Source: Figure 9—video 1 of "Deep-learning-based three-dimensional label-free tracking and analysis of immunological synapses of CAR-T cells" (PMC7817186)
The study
The authors image living cells without labels by optical diffraction tomography, which maps refractive index (related to protein density) in 3D. A neural network (DeepIS) then separates CAR-T cell, target cell and the contact zone between them (immunological synapse).

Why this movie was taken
To compare CAR-T cells with two costimulatory domains. Primary human T cells carrying a CD19-specific CAR meet K562 leukaemia cells expressing human CD19. Left panel: CD19-BBz (4-1BB domain); right panel: CD19-28z (CD28 domain). Each shows one pair as a 3D rendering. Colours are computed, not fluorescent: CAR-T cell cyan/blue, target purple; green probably marks the computed synapse region (overlap of the slightly dilated cell masks). The pink/magenta inside the target is not explained. Axis numbers are probably µm (unit not printed); the panels differ in scale. The clock runs from 00:00 to 04:56, apparently min:s; the paper's dynamic recordings used 3–8 s intervals.

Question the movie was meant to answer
How do the two cells and their contact change over the first minutes, and does this differ between the two CAR types?

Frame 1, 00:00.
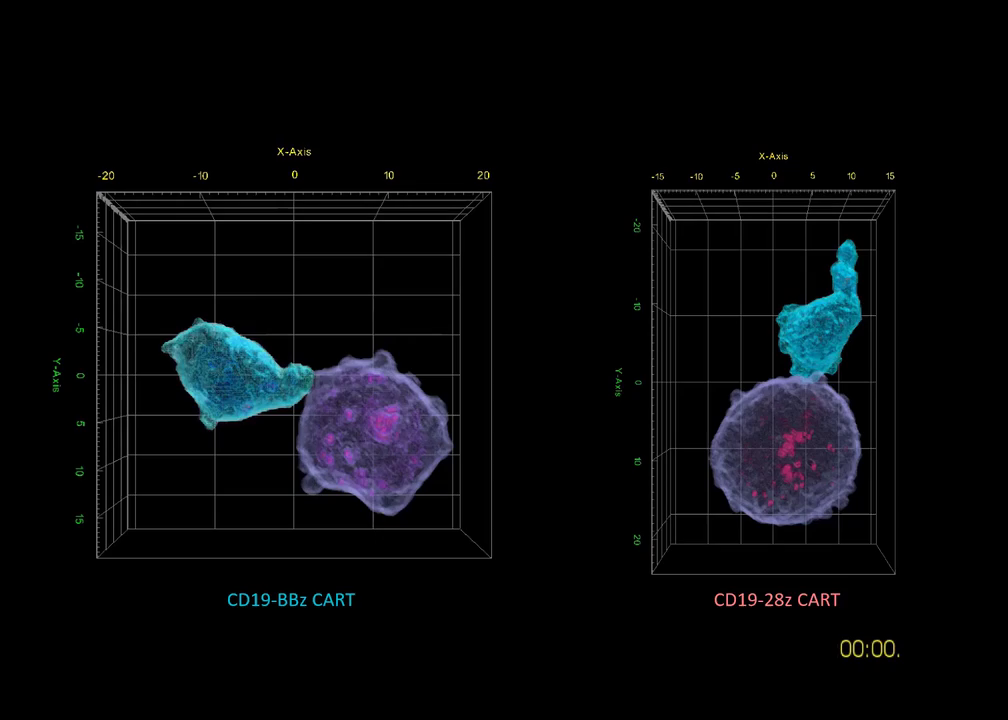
Both CAR-T cells are just touching, or about to touch, their leukaemia targets; no contact zone is clearly marked yet in either pair. Each T cell carries a CAR whose antibody-derived outer part binds CD19 on the K562 cell without needing MHC. Inside the cell, the CD3ζ tail (the "z") starts kinase signalling, and the 4-1BB or CD28 domain shapes costimulation. In T cells generally, this signalling, together with adhesion, reorganises actin so that the cell flattens on the target, then moves its centrosome and lytic granules toward the contact for killing. CAR synapses are reported to become functional within about 2 minutes, faster than the 5–10 minutes of T-cell-receptor synapses, and to lack their neat rings [PMC9694822]. The experiment asks how quickly that contact forms and whether the costimulatory domain alters it.

The CD19-BBz cell is elongated and approaches its target only through a narrow, blunt protrusion, with most of its body still held away. The CD19-28z cell meets its target with a somewhat broader end and trails a thin, knobbly process on the far side, probably a uropod left from crawling. Both shapes suggest motile, polarised cells that have not yet rounded up or spread. The targets are larger and still intact, with small surface blebs, more prominent on the BBz partner. Their dense internal spots may be nucleoli or lipid-rich granules, but refractive index alone cannot identify them. One pair per CAR allows description, not a general comparison.

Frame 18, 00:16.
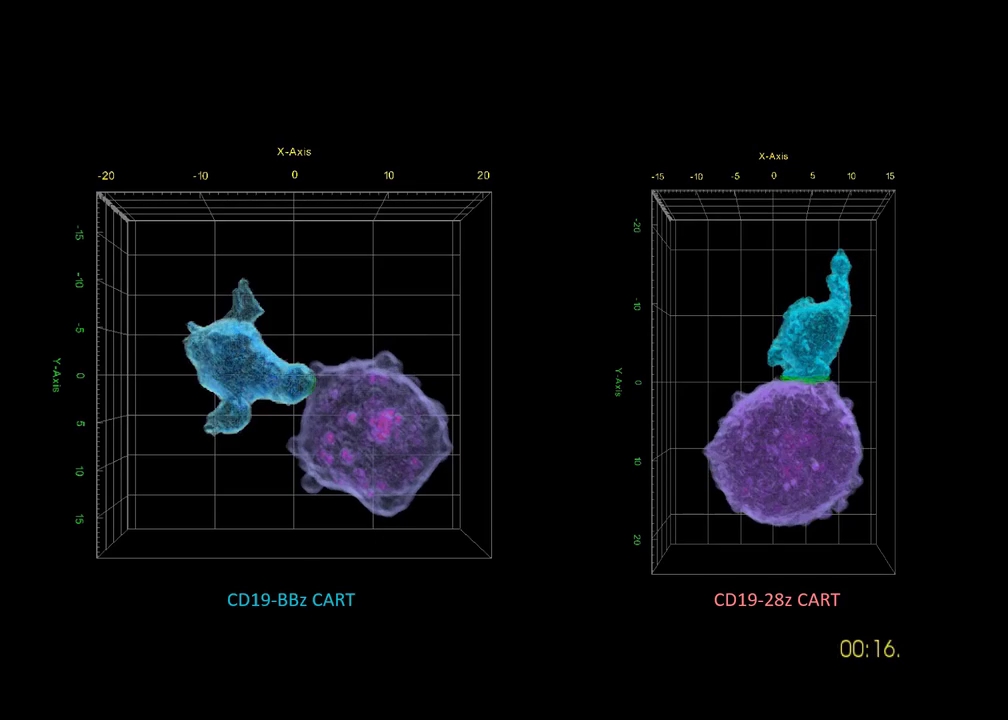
The CD19-28z cell has begun turning its first touch into a synapse. A tiny computed contact at 8 s widens by 16 s into a flat band about 6 µm across (if the axes are in µm), spanning most of the T cell's front end. Spreading this fast probably reflects branched actin pushing the membrane outward while CAR–CD19 bonds and adhesion molecules hold it down. The trailing process persists, so the cell is attaching at its front before giving up its crawling shape.

The CD19-BBz cell also registers contact, but only at the edge of its blunt tip. Its membrane activity is mostly elsewhere: two lobes grow from opposite sides of the body, one reaching roughly 4 µm in 16 s, while the rear draws in. These are probably actin-driven protrusions of a still-exploring cell, although blebbing is possible.

Both targets remain intact; the abrupt change inside the 28z partner is probably a rendering change, not damage.

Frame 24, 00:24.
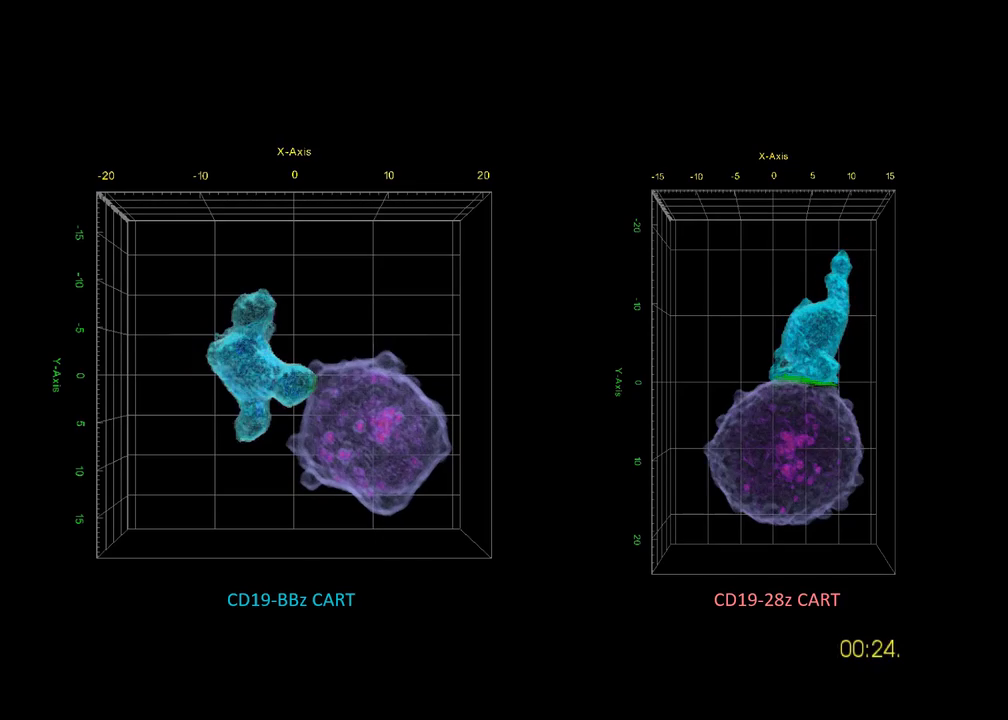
The CD19-28z cell keeps spreading its synapse, with the contact band growing from about 6 to 8-9 µm in 8 s. Both edges advance by roughly 1 µm. The front margin that overhung the target at 16 s now lies against it, so the cell's base flares like a skirt below a narrower body. This fits a lamellipodium-like actin edge laying down fresh membrane, where new CAR-CD19 bonds can form and probably reinforce signalling. The trailing process has barely moved, so spreading is still local to the front rather than a whole-cell collapse onto the target.

The CD19-BBz cell stays tethered at its blunt tip without widening the contact. Its rear draws in by about 2 µm while the side lobes become thicker and rounder, so cytoplasm is probably being squeezed into them by cortical contraction. That makes blebbing or bulk flow more plausible than before.

Both targets keep their outlines. The dense spots in the 28z partner are distinct again, supporting the rendering explanation.

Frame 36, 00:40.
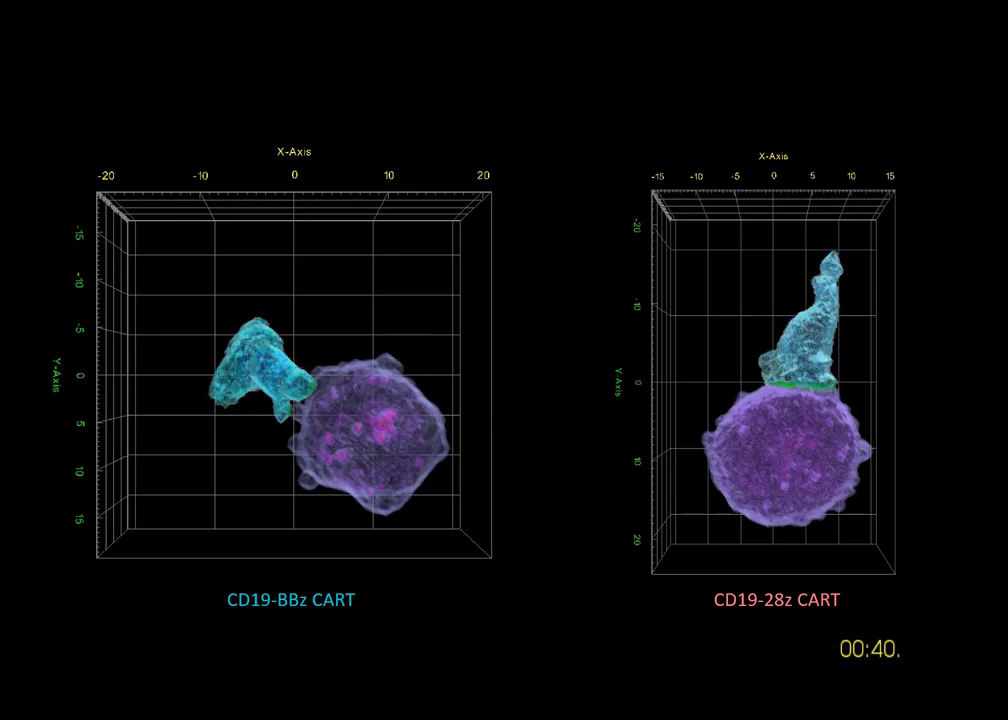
The CD19-28z cell has paused its fast spreading: its contact stays near 8–9 µm, so the first burst of synapse growth took roughly 16 s. Its front is still active. A small bud above one edge of the contact at 32 s swells by 40 s into a rounded lobe that overhangs the target without widening the synapse. This could be a ruffle whose membrane has not yet bound CD19, or a bleb pushed out by cortical contraction. The trailing process leans slightly but persists, so the cell has anchored without rounding up.

The CD19-BBz cell gains a second foothold. It withdraws the lobe farthest from the target by about 3 µm, while the opposite lobe thins, shifts toward the target and by 40 s meets a small bleb on the leukaemia cell, where a tiny second contact is marked. A new lobe also grows from the rear, bending the body into an arch. The cell's visible area falls by about a quarter to a third, so part of this folding is probably the body turning into the depth direction rather than shrinking. The rapid turnover suggests transient, exploratory protrusions, with contraction moving cytoplasm between them. The tip contact remains small, so adhesion is holding the cell without yet organising a broad synapse.

Neither target shows clear damage.

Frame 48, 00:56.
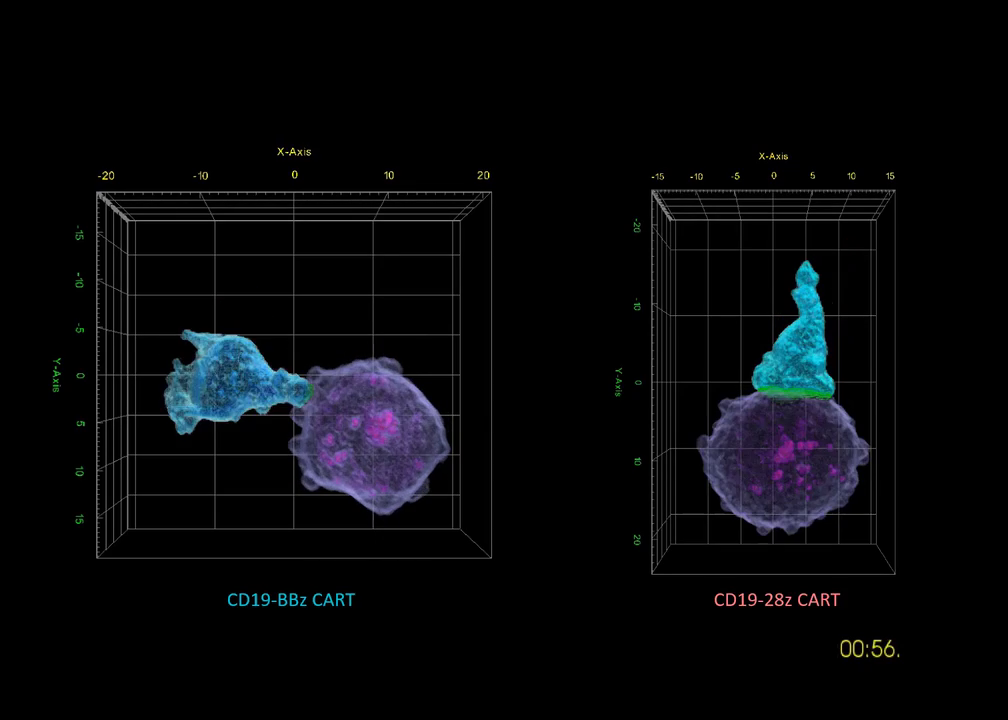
The CD19-BBz cell unfolds from its arch and stretches away from its target while still held at the tip. Its rear reaches about 5 µm farther out in 16 s, and the body rounds up behind a narrow neck, with several short processes fanning from the far side. Its visible area grows by about half, so some of this stretch is probably the body swinging back out of the depth direction. The lobe nearest the target still holds its tiny second contact at 48 s, then retracts into the body by 56 s, so that foothold is lost. Adhesion at the tip evidently resists this movement, but CAR signalling has not visibly redirected protrusion toward the target. The rear processes probably reflect actin-driven exploration.

The CD19-28z cell resumes spreading, more slowly. Its overhanging lobe settles into the flared base by 56 s and the contact widens to about 10 µm, which favours a ruffle that has now bound, although a bleb could also be absorbed. The trailing process swings about 3 µm to stand over the synapse without clearly shortening, so the cell is realigning rather than rounding up.

Neither target shows clear damage.

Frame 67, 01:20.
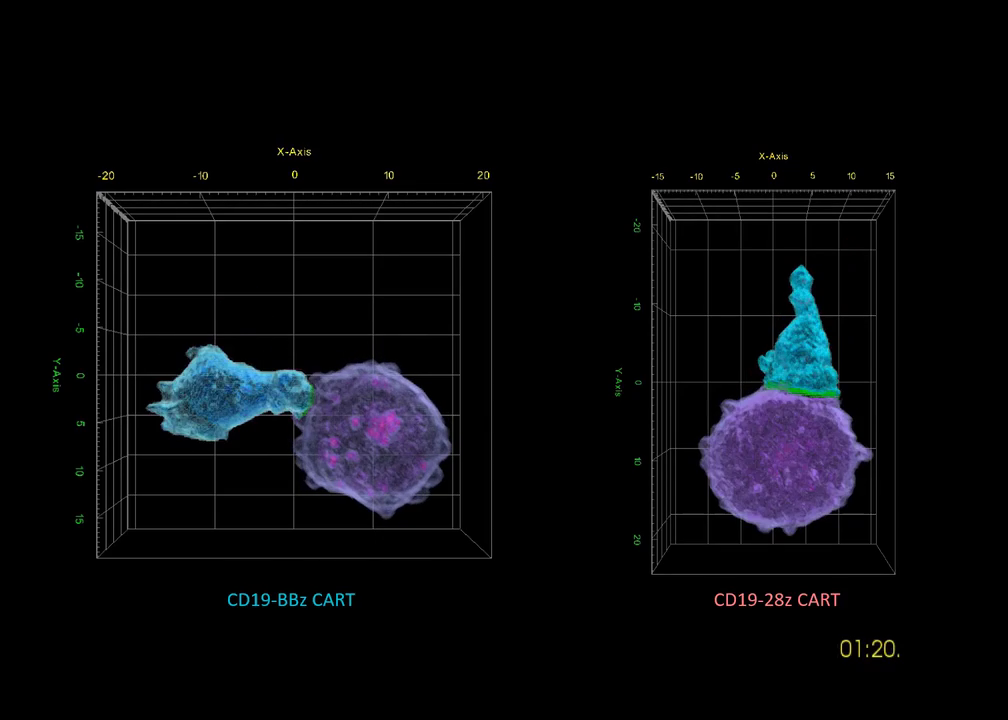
The CD19-BBz cell now starts to build on its tip contact instead of merely hanging from it. The contact lengthens from about 2 to 3.5-4 µm, most clearly after 1:04, while the blunt tip broadens and the neck behind it thickens. Cytoplasm is probably flowing forward as actin-driven spreading brings more membrane onto the target, letting more CARs bind CD19. The far end still remodels: its broad fan narrows into short, finger-like processes, and the rear extends slightly farther away. The cell is therefore spreading at its front without yet being fully reoriented.

The CD19-28z cell holds its synapse at roughly 9-10 µm. One edge retreats by about 1 µm while the other creeps outward, and a small lobe re-forms above the retreating edge. That weakens my earlier idea that the absorbed ruffle had bound firmly; this margin is still labile. Its body becomes more conical beneath the persistent trailing process.

Neither target shows clear damage; the 28z partner's altered interior again looks like rendering.

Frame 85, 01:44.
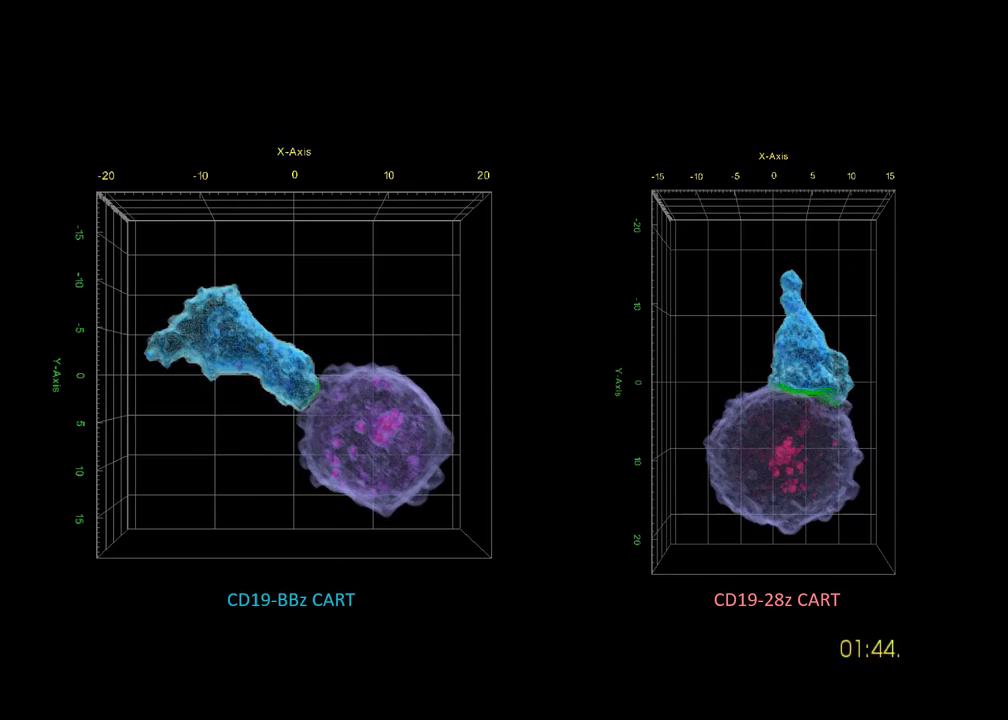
The CD19-BBz cell pivots on its synapse, which now acts as a hinge strong enough to hold a moving cell. Its far body drifts only slightly until 1:36, then swings about 5 µm sideways within 8 s while the tip stays attached. The contact remains near 3.5-4 µm, so the spreading seen earlier has stalled. The neck first narrows, then thickens as the body swings, suggesting that contraction and cytoplasmic flow drive the turn, with rear protrusions perhaps pulling to one side. The rear still remodels its processes, so protrusion is not yet focused on the target.

The CD19-28z cell shifts its edge activity across the synapse. The small lobe on one side is gone by 1:28; the opposite edge then creeps along the target, so by 1:36 the contact reaches roughly 10-11 µm if its faint outer end is counted. By 1:44 that side has swollen into a large lobe. The strongly marked contact is shorter, about 9 µm, but a fainter continuation runs behind the target's edge on both sides, so real detachment is uncertain. The synapse is therefore stable at its centre, with its activity confined to the margins.

Neither target shows clear damage.

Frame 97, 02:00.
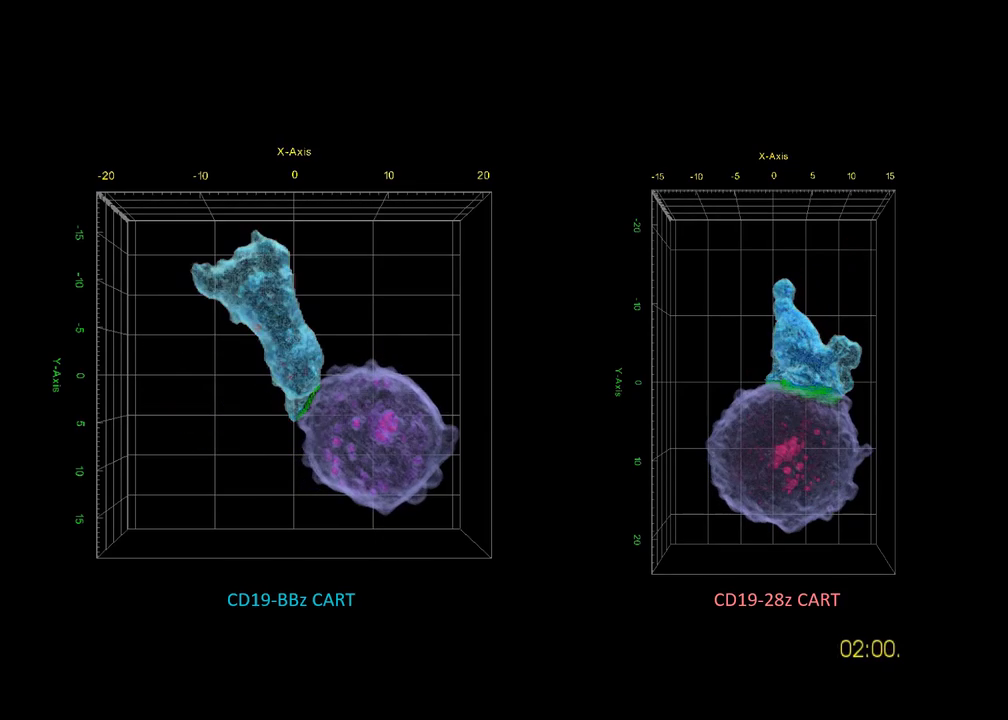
The CD19-BBz cell keeps pivoting on its synapse, and the contact grows as it turns. The far body moves about 4 µm by 1:52, then roughly 8-9 µm more by 2:00, while the contact lengthens from about 3.5 to 4.5-5 µm, mostly in the first 8 s. The spreading stall I noted was therefore brief. By 2:00 the contact lies along the side of the cell's front, with a thin lip at the tip. Rotation probably presses more membrane onto CD19, and actin-driven spreading may add to it. The cell stays elongated, so it has anchored without pulling its body onto the target.

The CD19-28z cell holds its synapse near 10 µm, so little or no contact was lasting lost at 1:44. Its marginal lobe meanwhile swells, lifts about 2 µm and becomes separated from the body by a cleft. This lobe adds no clear contact; it could be a bleb or a ruffle lifting off. The trailing process shortens only slightly.

The 28z partner gains one small bleb away from the synapse, which alone is not evidence of killing.

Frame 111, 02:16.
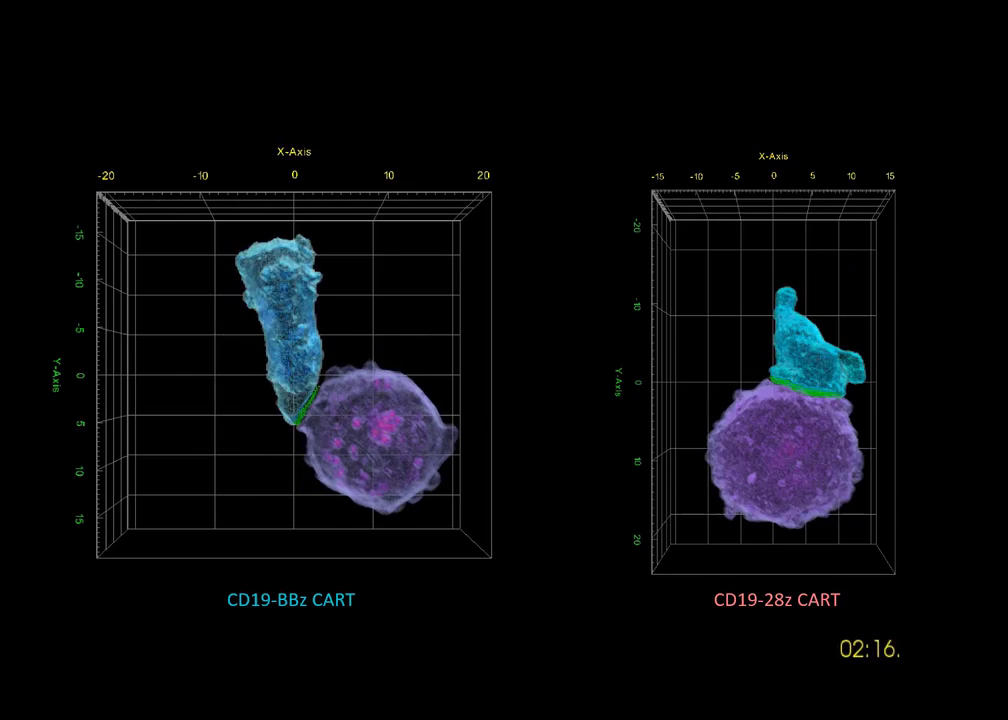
The CD19-BBz cell slows its pivot and settles further onto its synapse. The far body swings about 4 µm toward the target's side by 2:08, then only about 1 µm more. As it slows, the contact edges toward the tip, gaining perhaps 0.5 µm to reach 5-5.5 µm. The tip becomes a clear wedge pressed along the target, with the denser cell body stopping short of it. This is probably an actin-rich lamella that excludes organelles, so spreading now adds to what rotation began. The side horn at the far end draws in, but that end stays broad and ruffled.

The CD19-28z cell holds its synapse near 9.5-10 µm while its marginal lobe drops about 2 µm, reaches farthest outward at 2:08, then merges more broadly with the body, closing the cleft. The lobe still overhangs the target without adding contact. The trailing process sinks about 1 µm, hinting that the body is compacting.

The 28z partner's small bleb has retracted, arguing against lasting damage; its opaque interior is a rendering change.

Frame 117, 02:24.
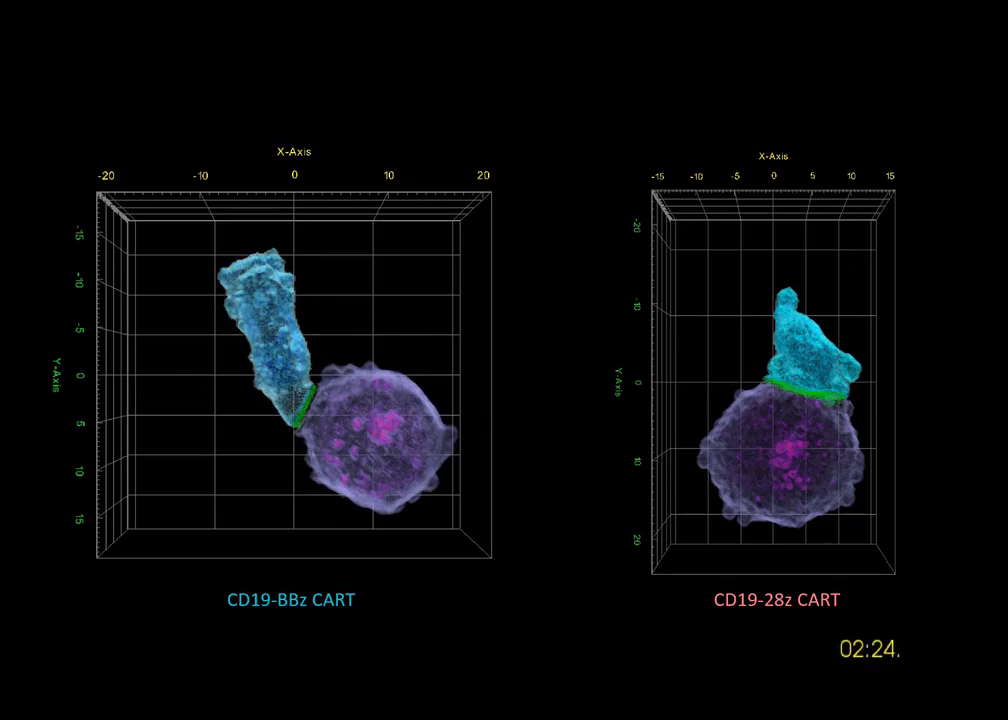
The CD19-28z cell advances the margins of its synapse as its overhanging lobe shrinks. The lobe draws in by about 0.5-1 µm and blends into a flared base, and the opposite edge of the base visibly moves outward by roughly 0.5-1 µm. The marked contact lengthens more than that, from about 9.5 to 11 µm, but the target turns see-through in the same step and no longer hides the end of the interface, so perhaps half of the gain is real. A lamellipodium-like ruffle settling onto CD19 would fit, although cytoplasm pushed down from a shrinking bleb could look similar. The trailing process hardly changes, so spreading remains local to the base.

The CD19-BBz cell reverses its pivot: its far body tilts about 2-3 µm away from the target while shortening by perhaps 1 µm, and its ruffled end narrows. The contact stays near 5 µm and looks more continuous along the wedge. It therefore now holds without the body leaning in, suggesting that adhesion, not just rotation, maintains it.

Neither target shows clear damage; the 28z partner's dense spots reappear through rendering.

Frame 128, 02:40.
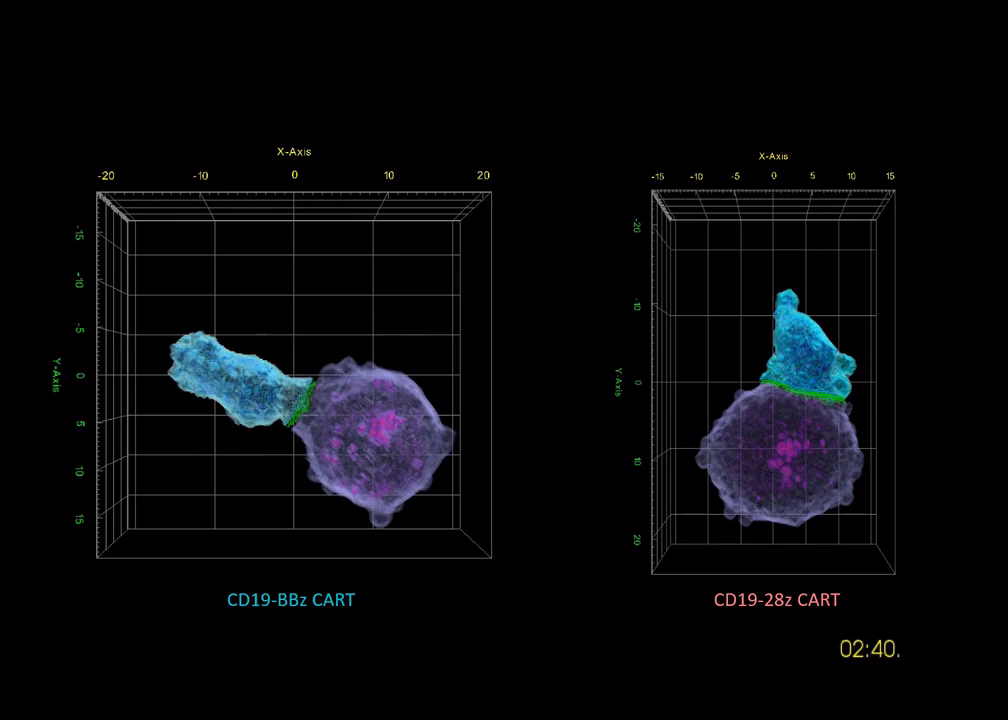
The CD19-BBz cell turns from lying obliquely against its target to standing nearly end-on, and its synapse survives the turn. Its far end sweeps away about 12-13 µm at a near-steady pace, yet the contact widens from about 5 to 5.5-6 µm, mostly by 2:32, then holds. Rotation pressing membrane onto the target therefore cannot explain this gain; adhesion and active spreading at a flared front foot are more likely. The body also looks 2-3 µm shorter and bulges just behind the foot, so contraction is probably driving cytoplasm forward, although tilt in depth could contribute. This is its clearest reorientation toward the target so far.

The CD19-28z cell keeps its synapse near 10.5-11 µm, while its marginal lobe draws in by about 1 µm and splits into two small bulges. The latest gain has thus lasted at least 16 s.

The BBz partner extends a bleb of about 2 µm away from the synapse by 2:40; alone, this does not indicate killing.

